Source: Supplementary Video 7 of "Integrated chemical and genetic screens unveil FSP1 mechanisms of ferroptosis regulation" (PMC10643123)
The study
Ferroptosis is a form of cell death driven by iron-dependent lipid peroxidation. GPX4 and FSP1 are two enzymes that protect cells from it. The authors mutate FSP1 and screen small molecules to learn how the enzyme works and how compounds act on it. One compound from a screen on mouse FSP1 is called viFSP1, and they test it on FSP1 from several species.

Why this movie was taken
It is one of a set with human, mouse, rat or chicken FSP1. The cells are Pfa1 mouse embryonic fibroblasts with Gpx4 knocked out, stably expressing wild-type chicken FSP1. One image is recorded, then viFSP1 is added to 10 µM; no ferroptosis inhibitor is given. Imaging is on a Nanolive 3D Cell Explorer, a label-free microscope that maps refractive index (brighter means optically denser), so no fluorescent marker is described. Single greyscale panel, one image every 5 min, at 37 °C and 5% CO2. The printed clock (hours:minutes) runs from 00:00 to 07:25. The scale bar length is not stated.

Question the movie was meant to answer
Does viFSP1 change the appearance or behaviour of cells carrying chicken FSP1, and if so, how and when?

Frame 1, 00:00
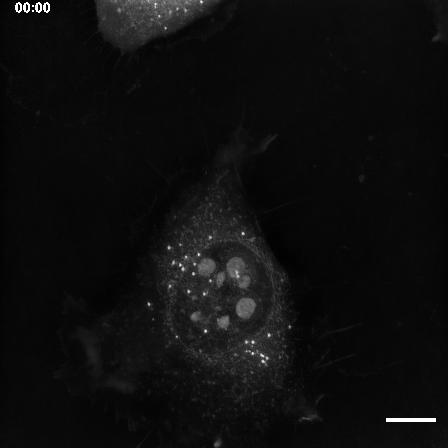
This fibroblast is alive, adherent and dependent on chicken FSP1 to keep its membranes intact. It lacks GPX4, which normally reduces phospholipid hydroperoxides before iron can turn them into chain-propagating radicals. From other work, FSP1 takes over by a different route: anchored to membranes by myristoylation, it uses NAD(P)H to regenerate reduced ubiquinone and vitamin K, which trap lipid radicals. If viFSP1 blocks the chicken enzyme, peroxidation should go unchecked, and the cell would be expected to swell, lose membrane integrity and die. If the compound does not act on this species' enzyme, the cell should carry on as normal.

This image is the baseline, taken before the drug. The cell is spread thin, with lamellae and fine processes holding the substrate, and shows no blebbing or ballooning. Its nuclear envelope is a smooth, continuous rim around several dense nucleoli, where ribosomal RNA and protein concentrate. The granular cytoplasm probably reflects mitochondria and other organelles, while the small, very refractile dots around and over the nucleus are probably lipid droplets. A neighbour, only partly in view, looks optically denser, probably because it is thicker or more rounded; its smooth edge gives no sign of rupture. Label-free contrast cannot show FSP1 activity or lipid peroxidation directly.

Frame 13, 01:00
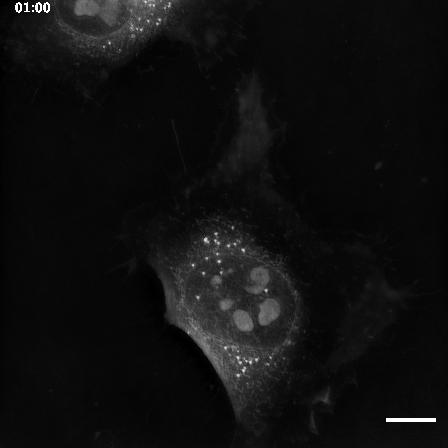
Through the first hour with viFSP1 the fibroblast stays alive and motile, so its cytoskeleton, ATP supply and plasma membrane are still working. It pushed out a long tapered process by 00:10, then lost it within a single interval, between 00:30 and 00:35, as the nucleus jumped about one and a half scale bars away while marks on the substrate hardly moved. That is too abrupt for the steady crawling seen otherwise and looks like elastic recoil, with stored actomyosin tension probably released when the process let go. By 00:50 the cell was spreading new thin lamellae. Now one flank is drawn into a smooth concave arc, the shape expected where tension pulls an edge taut between adhesions. This cycle looks like ordinary fibroblast migration.

The nuclear rim remains continuous and the nucleoli distinct, though they have shifted relative to one another, probably through nuclear rotation and perhaps some fusion. Several low-index vacuoles appeared beside the nucleus with the recoil at 00:35; one was left at 00:40, it shrank by 00:45 and was gone by 00:50. They were probably fluid-filled endosomes or macropinosomes, and no general swelling followed. The neighbour also shows an intact nucleus and spread margins.

Neither cell shows ferroptotic ballooning, but peroxidation could be building unseen, so an hour cannot establish that chicken FSP1 resists the compound.

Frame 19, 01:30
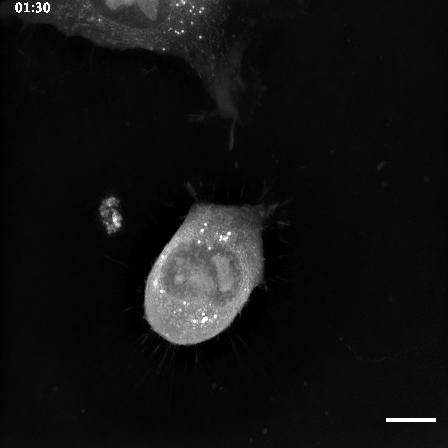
The fibroblast is giving up its spread shape and pulling itself into a compact, thicker body, most of it within the last 15 minutes. Until 01:10 it was still elongated and spread. By 01:15 its lamellae were withdrawing, and by 01:30 it is nearly oval, leaving fine retraction fibres that still tether it to old adhesion sites. Probably actomyosin contraction is outpacing adhesion. The nucleus has a smaller outline, as expected if it grows taller once flattening tension is released, and its nucleoli, discrete at 01:25, are now blurred.

Early mitotic rounding would fit this, but no condensed chromosomes are resolved, so a strong migratory contraction or early drug-induced stress remains possible. Ferroptotic rupture is not evident: the margin is smooth and unblebbed, and the cytoplasm looks denser, not diluted by incoming water, though thickness contributes to that.

The neighbour, given the same drug, stays spread and extends a tapered process, so the rounding is not shared.

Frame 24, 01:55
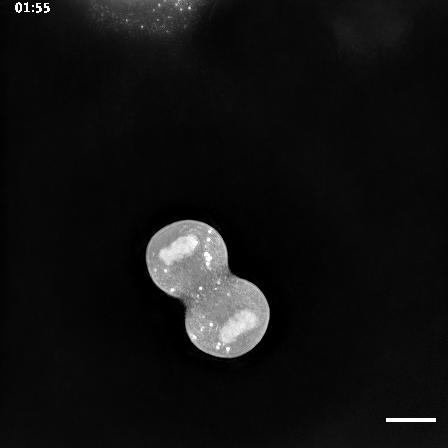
The rounding was entry into mitosis, not migration or drug stress as I had left open: the fibroblast has divided its chromosomes and is now in cytokinesis. It became nearly spherical by 01:40, probably through cortical actomyosin tension and osmotic pressure, while its nuclear outline disappeared, consistent with envelope breakdown. Streaks along the future division axis at 01:50 are probably separating chromosome arms, perhaps with spindle fibres. By 01:55 two compact chromatin masses lie in opposite halves, and a furrow, presumably drawn in by an actomyosin ring, has narrowed the cell between them. Refractile droplets are shared between both halves.

Such quick progress suggests the spindle checkpoint was satisfied without marked delay. The smooth, unblebbed cortex argues against ferroptotic rupture, and the cell retains the energy and membrane integrity to divide nearly two hours into viFSP1. Later death remains possible. The neighbour blurs as the focal plane probably rises, so its fading process cannot be read as retraction.

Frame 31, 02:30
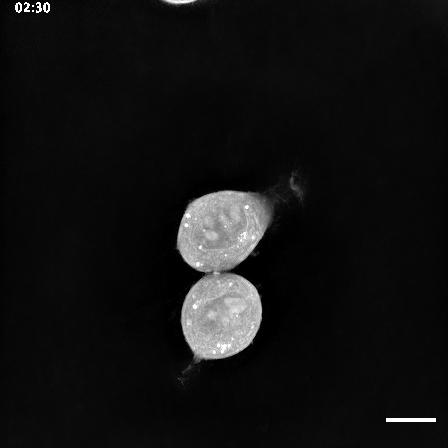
The two daughters are leaving mitosis and returning to interphase. The furrow closed almost completely between 01:55 and 02:00, and a short, narrow bridge still joins them at 02:30, probably the midbody, so final abscission may not have happened. Their chromatin lost its compact outline within the same five minutes, as expected when falling CDK1 activity lets chromosomes decondense. Discrete dense bodies, probably nucleoli resuming ribosomal RNA synthesis, appear from about 02:10, and by 02:20–02:30 curved rims enclose them, consistent with rebuilt nuclear envelopes.

Respreading begins on the sides away from the bridge: small protrusions appear by 02:20, and by 02:30 one daughter tapers into a broader, thin extension, presumably actin-driven. Neither daughter swells or blebs, so division was completed this far without visible ferroptotic damage.

The neighbour has withdrawn its tapered process and become denser and smooth-edged. It could be entering mitosis, contracting or becoming stressed; too little remains in view to tell.

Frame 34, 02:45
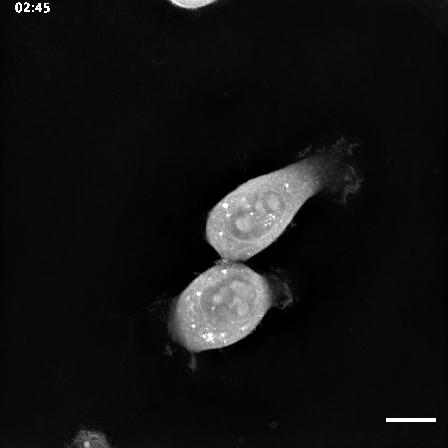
Both daughters are now rebuilding adhesion and polarity, a step that needs ATP, actin assembly and an intact membrane. The first to respread has stretched into a teardrop, its leading process broadening gradually until 02:40 and then fanning out by 02:45. The curled, denser folds at its tip are probably membrane ruffles, where Arp2/3-driven actin pushes the edge faster than new adhesions hold it down. Its sister lags: through 02:35 it stays round, carrying only a thin, frayed-tipped process on the side away from the link. By 02:40 a second patch of ruffling has appeared on its flank, and by 02:45 it has thin lamellae on opposite flanks as well as the remnant of the first process, so it has not yet settled on one front.

Nuclear rims and nucleoli are sharper, consistent with continuing nuclear reassembly, though flattening of the cells would also help resolve them. A narrow contact with a small dense body, probably the midbody, still links the sisters, so abscission remains unconfirmed.

Neither daughter balloons or blebs 2 h 45 min into the recording, which weakens the case for rapid killing by viFSP1. The neighbour remains compact.

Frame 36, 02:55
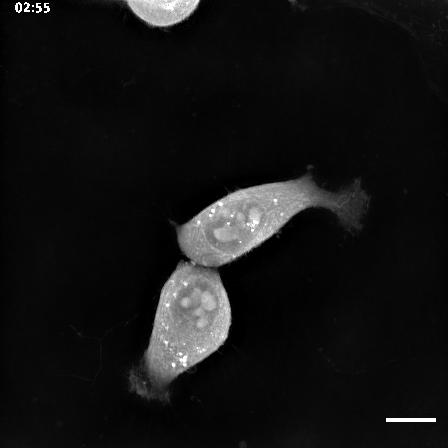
The lagging daughter has now chosen a front, so both sisters are polarised and pulling away from each other. At 02:50 it still protruded on opposite flanks. By 02:55 the flank lamella has withdrawn and a single ruffled process remains, facing away from its sister, with the nucleus toward the rear. Probably Rac-driven actin assembly won at one edge while contractility suppressed the other; a bias from the old division axis or from contact with the sister could explain the direction. The first daughter's broad front has narrowed into a stalk ending in a fan-shaped lamella, as expected if its tip holds adhesions while its sides contract. Part of the displacement is shared by the neighbour, so it is not all migration.

Nucleoli stand out as larger, rounder bodies in the second daughter, consistent with ribosome production resuming, though flattening also sharpens them. Small dense bodies persist at the sisters' contact, leaving abscission unresolved.

More of the neighbour is visible: it is rounded, dense and smooth, without ballooning, so mitotic rounding or stress both remain possible. Neither daughter shows ferroptotic damage.

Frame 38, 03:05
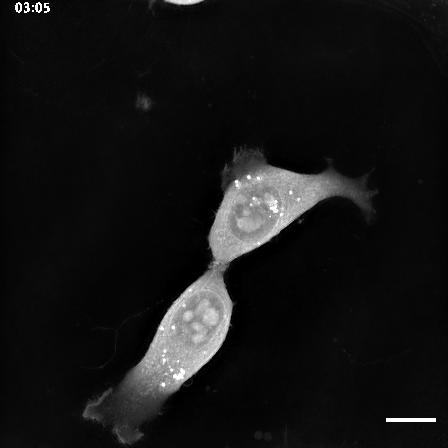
The sisters are pulling on the link between them, drawing its two sides out into tapered tails. Their broad contact at 02:55 is a slender neck by 03:05, still bearing small dense bodies that may include midbody remnants. It looks wider than a midbody alone, so the tails probably also adhere, and abscission remains unconfirmed.

The second daughter supplies most of the new advance. Its lamella extends steadily to more than a scale bar beyond its earlier edge, with ruffled lobes at the tip, and its nucleus shifts slightly the same way, so adhesions probably now grip well enough to draw the body forward.

I described the first daughter as settled on one front, which was premature: a small bump at 03:00 becomes a spiky-edged lamella on its flank by 03:05, while its old fan shrinks and splits. Probably the two fronts compete for actin machinery.

Both nuclear rims are continuous, and neither daughter balloons or blebs. The neighbour has almost left the field, partly through drift, so its state cannot be judged.

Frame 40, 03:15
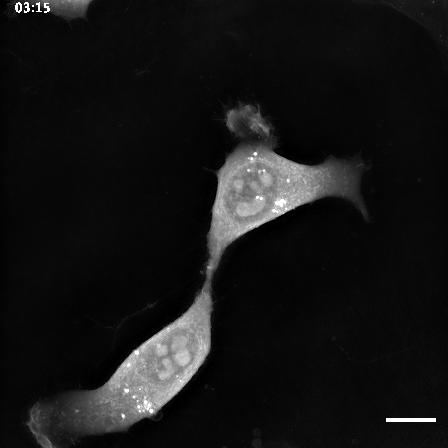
The sisters are converting their new adhesions into movement in opposite directions, stretching the link between them. The short neck lengthens into a slender strand, while fixed marks on the substrate barely move, so this separation is real migration. The second daughter's nucleus advances steadily, nearly a scale bar in ten minutes, behind a lengthening lamella whose curled edge is probably an actin ruffle. Forward traction, probably with actomyosin contraction, must be carrying the whole body. The strand still carries small dense bodies, so a midbody may persist, and abscission is still unconfirmed.

The first daughter's flank lamella folds back at 03:10, then extends farther by 03:15 as its nucleus shifts that way. Its older fan broadens again too, so I overstated the competition: both fronts remain active, and direction is unsettled.

Nucleoli stay distinct, and neither sister balloons or blebs, so at 3 h 15 min viFSP1 has not visibly impaired motility or membrane integrity. The cell edge re-entering the field is too partial to judge.

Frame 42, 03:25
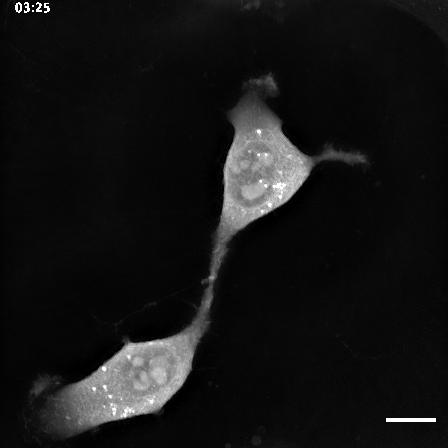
The first daughter has now resolved its competing fronts in favour of the flank lamella, so the direction I left open at 03:15 is mostly settled. Its older fan collapses to a pointed tip by 03:20 and is a thin process by 03:25, while the flank lamella lengthens and the nucleus follows it. Probably Rac-driven protrusion has consolidated at one edge, with the abandoned arm retracting under actomyosin contraction but still held by a few distal adhesions.

In the second daughter, the nucleus moves about half a scale bar toward a front that gains little ground and loses its ruffled rim, so the body is catching up with its lamella.

The link lengthens further, its small dense bodies staying almost still between the receding tails. This position strengthens the case for a midbody or its remnant, but membrane continuity is unresolved and abscission unconfirmed.

Neither daughter swells or blebs, so coordinated motility persists at 3 h 25 min.

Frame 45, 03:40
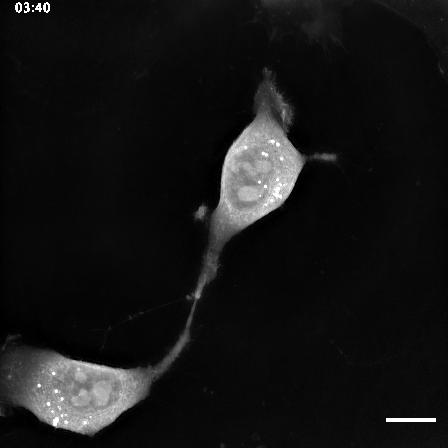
The second daughter keeps migrating while the first loses its grip on direction, so the pull on their link is now one-sided. The second daughter spreads a broad, ruffled lamella through 03:35, and its nucleus follows by about a scale bar in 15 minutes, so protrusion, adhesion and contraction remain coupled.

I called the first daughter's direction mostly settled too soon: its new front narrows to a stalk by 03:30 and a bare spike by 03:35, then regrows a ruffled veil by 03:40. Its nucleus hardly advances, its older arm keeps shortening, and a small protrusion appears beside its tail. Probably adhesions at the front failed and actin assembly then restarted from the spike.

The link thins to a thread on the second daughter's side of the dense bodies, which shift slightly that way, as expected under its traction. No break is visible, so abscission is still unconfirmed.

Both nuclei stay intact without ballooning. The first daughter's compaction resembles a failed protrusion more than ferroptosis, though early stress is not excluded.

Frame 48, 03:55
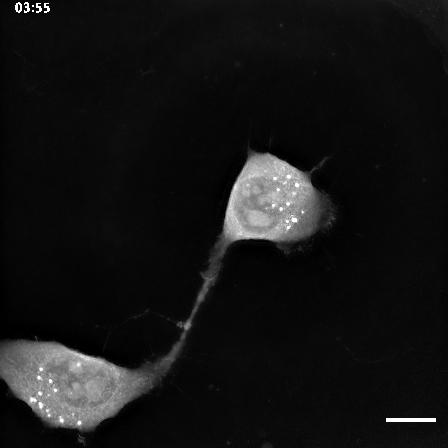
The first daughter has abandoned its old front and built a new one, so its compaction at 03:40 now fits failed protrusion better than early ferroptosis. The veil it had regrown collapses to a spike by 03:45 and is gone by 03:50, leaving fine retraction fibres as the body and nucleus pull back about half a scale bar. A small ruffle appears on its flank at 03:45 and widens by 03:50, and cytoplasm fills behind it by 03:55. Probably Rac-driven actin assembly restarted where contractility was low. A neighbour's fringed edge comes near the failing front and then withdraws, but no contact is visible, so contact inhibition is only a guess.

The second daughter's nucleus advances little, and its tail broadens toward the link. The dense bodies shift about two-thirds of a scale bar toward it, slightly farther than the first daughter's nucleus falls back, probably because tension changed when the first daughter lost its anchorage. The link stays unbroken, so abscission is unconfirmed.

Both nuclear rims persist, without blebbing or ballooning.

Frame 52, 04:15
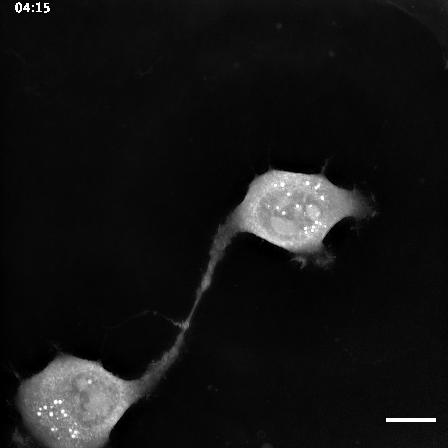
The sisters have swapped roles: the first daughter now advances while the second gives up its old front. In the first, the new ruffle grows into a curled rim by 04:05 and a broad lamella by 04:10. Its nucleus follows by just over half a scale bar, moving in among droplets that had lain ahead of it, so traction is again coupled to the body. By 04:15 that lamella has narrowed to a stalk while a second ruffle appears on its flank, so direction may split again.

The second daughter's leading lamella withdraws, leaving fine fibres, and its body becomes compact. Ruffling on another flank from 04:00, followed by body expansion that way, suggests repolarisation, though part of it leaves the field.

The link's dense bodies hardly move, perhaps because substrate attachment or balanced tension holds them. The thinnest stretch is now on the first daughter's side, without a visible break, so abscission remains unconfirmed.

Neither sister blebs or balloons; both nuclei remain distinct at 4 h 15 min.

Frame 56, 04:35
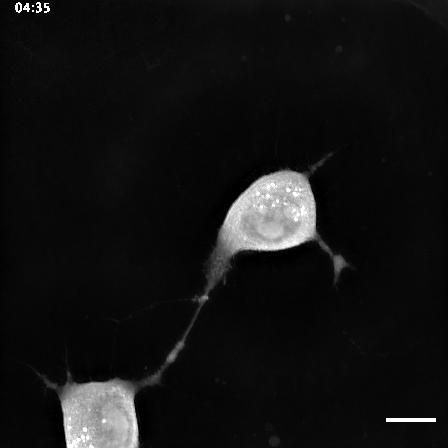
The first daughter has lost another front and is falling back toward its sister, so its advance at 04:15 did not last. The narrowed stalk shrinks to a remnant by 04:20 and is gone by 04:25. The flank ruffle briefly fans out at 04:20, then collapses to a forked process and, by 04:35, a thin arm with a spread tip still attached. Relative to substrate marks, its nucleus retreats about 0.4 of a scale bar, probably because contraction outpaced weak frontal adhesion.

The second daughter shifts about half a scale bar away from its sister, drawing out tapered arms from its trailing side. The link's dense bodies nevertheless move nearly half a scale bar toward the first daughter as its tail shortens and thickens, suggesting that its contraction reels them in. The link still shows no break.

Both sisters are now compact and optically denser, probably partly through thickening. Repeated failed spreading makes stress harder to dismiss, but smooth margins and visible nuclei show no ferroptotic ballooning at 4 h 35 min.

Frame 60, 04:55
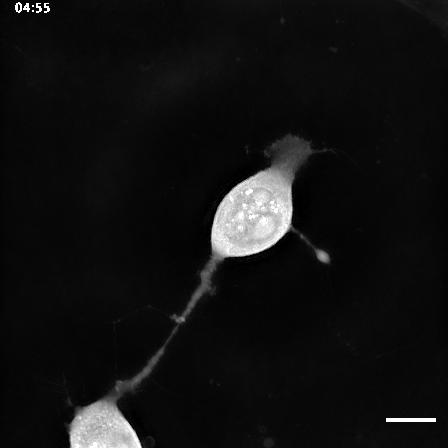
The first daughter has restarted protrusion, which weakens the case that its compaction at 04:35 was the start of drug-induced failure. A new thin lamella appears at 04:50 beside the remaining thin arm and by 04:55 is a fan on a short neck, so actin assembly and attachment still work. The body has not yet followed it. The older forked arm loses its spread tip, which rounds into a bulb on a thin stalk by 04:45; this is probably cytoplasm left in a detaching process rather than a ferroptotic bleb.

The link is under renewed tension: the first daughter's tail ruffles at 04:45, then narrows and lengthens, and by 04:55 the link is nearly straight. Its dense bodies move about half a scale bar back toward the second daughter, which tapers toward the link as it moves farther out of the field. Its pull has probably overcome the earlier reeling-in, and no break is visible.

In the first daughter, a second nucleolus becomes clear and droplets overlie the intact nucleus, probably through rotation or refocusing. Neither sister balloons at 4 h 55 min.

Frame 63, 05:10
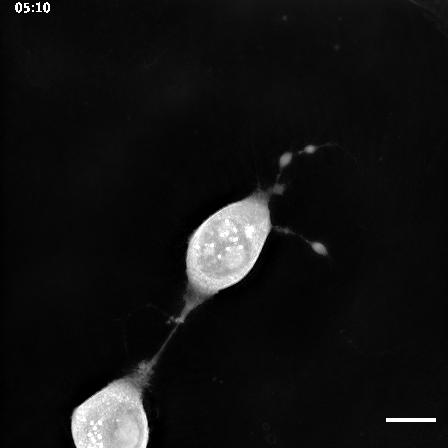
The sisters are now being drawn back toward each other, because the first daughter has lost its newest front. Its fan collapses to a thin arm by 05:00, so I gave that restart too much weight as evidence against failing adhesion. By 05:10 the arm has become a string of beads like the bulb on the older process. Probably its actin support has withdrawn and membrane tension has pearled the remaining cytoplasm. The beads lie on abandoned processes, not the cell body, which argues against ferroptotic blebbing.

With little holding it in front, the first daughter's nucleus retreats nearly a scale bar as its tail shortens and broadens. The second daughter also moves back into view, its tail ruffling by 05:10. The link's dense bodies stay almost still, consistent with anchorage or balanced pulls, and the straight strand shows no break.

Both nuclei are visible and neither body balloons at 5 h 10 min, but the persistent failure to respread keeps sublethal stress possible.

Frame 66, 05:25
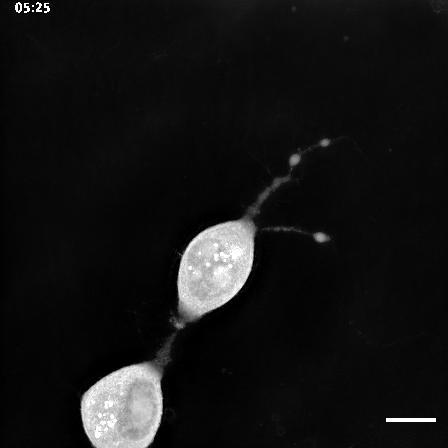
The first daughter is still retreating, so the sisters draw closer, but its abandoned arms stay attached. Relative to substrate marks, its body falls back about two-thirds of a scale bar and absorbs most of its tail. The link's dense bodies, still at 05:10, are now carried along: they shift nearly half a scale bar toward the second daughter and end at the first daughter's rear margin. One frontal stub lengthens into a thicker process while its tip stays nearly fixed. This is probably cytoplasm left or drawn out behind a retracting body rather than fresh protrusion, since no fan or ruffle forms. The beads also remain close to their earlier positions, suggesting that contraction outpaces de-adhesion.

The second daughter moves about a quarter of a scale bar toward its sister. Its tail extends along the strand by 05:15, replacing much of the thread with a broader process, probably through actin-driven protrusion. No break is visible, so abscission is unconfirmed.

The first daughter's nuclear rim is fainter, probably because the cell is thicker or refocused; its sister's remains clear. Neither body balloons at 5 h 25 min, though stress is still possible.

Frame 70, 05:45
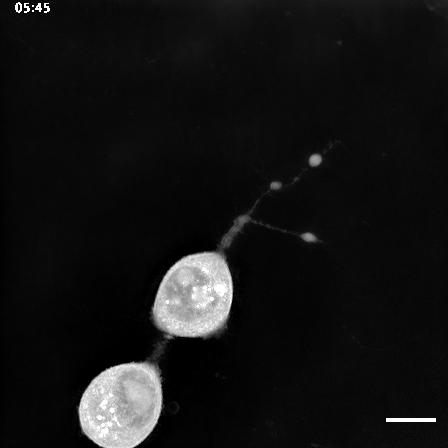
The sisters now lie almost against each other, because the first daughter keeps losing frontal anchorage. Relative to substrate marks it falls back just over half a scale bar and shortens from a spindle to a near-oval, while its sister edges only slightly toward it and loses its angular corner. Probably cortical actomyosin tension is rounding both bodies as adhesion weakens. The link's dense bodies stay at the first daughter's rear margin, with no visible break.

The retreating body leaves a common stalk from which both abandoned arms now branch. On one, a new bead buds from the thinning stub by 05:35, and by 05:45 the two outer beads have apparently merged into one larger bead. This supports tension-driven pearling, in which cytoplasm can flow between beads.

A low fringe from 05:40 on the first daughter's flank near the link may be a new ruffle. Its nucleus is clearer again, so the earlier fading was not lasting damage. Neither sister balloons or blebs at 5 h 45 min, but both being rounded keeps drug stress possible.

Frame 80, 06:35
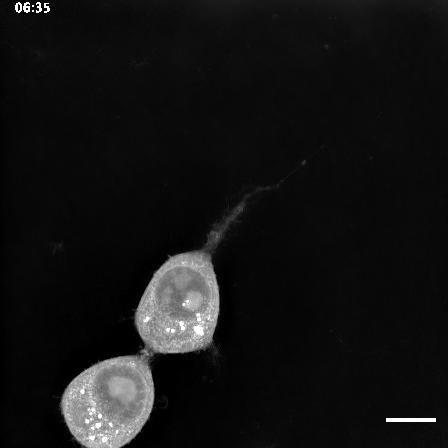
Both sisters are probably starting to take in water, while the first daughter recovers cytoplasm from its abandoned arms. From about 05:50 their signal falls steadily, and by 06:35 it is roughly a quarter lower than at 05:45, cytoplasm and nucleoplasm together, while the first daughter's outline covers about a fifth more area. Flattening onto new adhesions would also broaden and dim a cell, but no lamella spreads and both bodies stay rounded. Cell height is not measured, so mild respreading cannot be excluded. Fine spikes, corners and a transient protrusion on the first daughter's rear flank show that some actin activity and adhesion remain. Sharper nuclear rims and nucleoli fit a thinner or more dilute interior.

The two beads on the longer arm fuse by 06:05. The merged bead then moves toward the body and is absorbed into a thickening stalk by 06:35, while the bead on the other arm runs into the stalk by 06:25. These arms were therefore still continuous with the cell, with tension probably driving cytoplasm home; that returns volume but would not by itself dilute the body.

The link is now a short neck carrying its dense bodies, as the first daughter's rear extends toward its nearly stationary sister. Abscission remains unconfirmed. Neither sister balloons or ruptures at 6 h 35 min.

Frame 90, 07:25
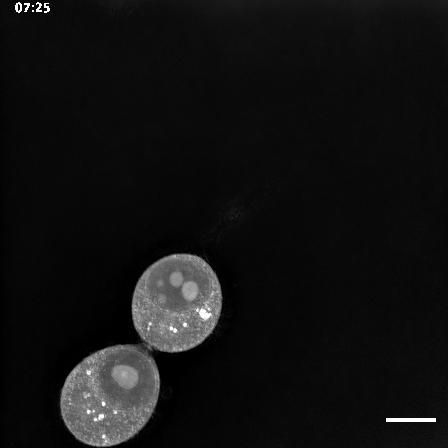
Both sisters are probably swelling further as their membranes lose control of ions and water, as expected of ferroptosis. The first daughter still has spikes and corners at 06:50, but by 07:10 it is a smooth oval and by 07:25 nearly round. Its frontal stalk fades in place, leaving only faint residue, so adhesion and protrusion have failed. Rounding alone should make a cell look denser, yet both sisters continue to dim, to about 45% below their 05:45 signal. The first daughter holds its enlarged outline as it rounds and its sister keeps broadening, so water entry is the best explanation. The nucleoplasm dims in step with the cytoplasm, leaving rounder, sharper nucleoli, and persisting nuclei make mitotic rounding unlikely. In other fibroblasts undergoing ferroptosis, ion fluxes and swelling come before the membrane finally gives way [PMC8167089, PMC10987646].

Neither sister has visibly ruptured: their margins are continuous and their contents remain denser than the medium. Abscission is unconfirmed.

The near-synchronous decline supports viFSP1 acting on chicken FSP1, with death delayed long enough to permit division. In the companion recording with the ferroptosis inhibitor liproxstatin-1, chicken-FSP1 cells given viFSP1 are still spread at this time, which points to lipid peroxidation as the cause. No peroxidation marker is shown here, so other stress remains possible.

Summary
Without GPX4, these fibroblasts rely on FSP1, which in other work uses NAD(P)H to regenerate radical-trapping ubiquinone and vitamin K in membranes [PMC9402432, PMC10516921]. If that supply fails, iron-driven lipid peroxidation should make membranes leaky, so water follows ions into the cell. The main fibroblast was spread at 00:00 and migrated for about an hour. It then rounded from 01:15, entered cytokinesis by 01:55 and produced two daughters that rebuilt nuclei by 02:30. The daughters respread and migrated apart until about 03:40, joined by a thin link. From 03:30 the first daughter repeatedly built fronts and lost them, and by 05:10 its abandoned arms had pearled. Both daughters became compact and dense, drew together and were rounded by 05:45. From about 05:50 they dimmed steadily while broadening. By 07:25 their signal is about 45% lower and their outlines roughly a quarter larger, and they are smooth and nearly round with pale nuclei, most consistent with early ferroptotic swelling. Neither visibly ruptured.

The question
Yes, with a delay. After viFSP1, cells carrying chicken FSP1 stay motile and divide normally for hours. Both daughters then lose processes and motility and probably swell, from about 05:50 and most clearly between 06:35 and 07:25. Comparing 04:55 with 07:25 shows the change best: compact, dense cells with processes become smooth, dilute and rounded. The companion recordings support ferroptosis. With liproxstatin-1 added, chicken-FSP1 cells under viFSP1 divide, respread and are still spread at 07:25, although small blebs come and go on them, so blebbing alone is not a sign of death. With human FSP1 and no inhibitor, a cell rounds, pales and broadens in the same way from about 03:45, then loses its contents from about 05:25. By that comparison the chicken sisters stop just short of rupture. The case is strong but not complete: this movie follows just two sister cells closely, each condition was filmed once, and there is no vehicle control or peroxidation marker.

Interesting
First, the sisters stay linked from 02:00 to 07:25 and decline almost together. They may share cytoplasm through an unfinished bridge, spreading damage, or simply have inherited the same state. Continuity is uncertain; photoactivated GFP in one sister, or cutting the bridge, would test it.

Second, failing fronts and pearled arms precede the swelling by about one to two hours. A cell with rat FSP1 under viFSP1 does the same, rounding up dense and leaving a beaded process behind before it pales, whereas liproxstatin-protected daughters flatten and show no such beaded arms. Weakening adhesion or actin support could therefore be an early effect of peroxidation, though ordinary post-mitotic searching is possible and the protected cells were crowded together; my confidence is moderate. Imaging paxillin and F-actin with a lipid-peroxidation probe, with and without liproxstatin-1, would establish order and cause.

Third, at 07:25 the nucleoplasm is pale around rounded nucleoli, and both nuclei lie near the cell margin. The same pale, off-centre nucleus appears in the swelling human-FSP1 cell, so it probably belongs to the death process. The dilution is convincing; its cause is less so. Water entry, halted ribosomal RNA synthesis or nucleolar fusion could contribute. Quantitative refractive index, nascent-RNA labelling and osmotic controls would separate these.

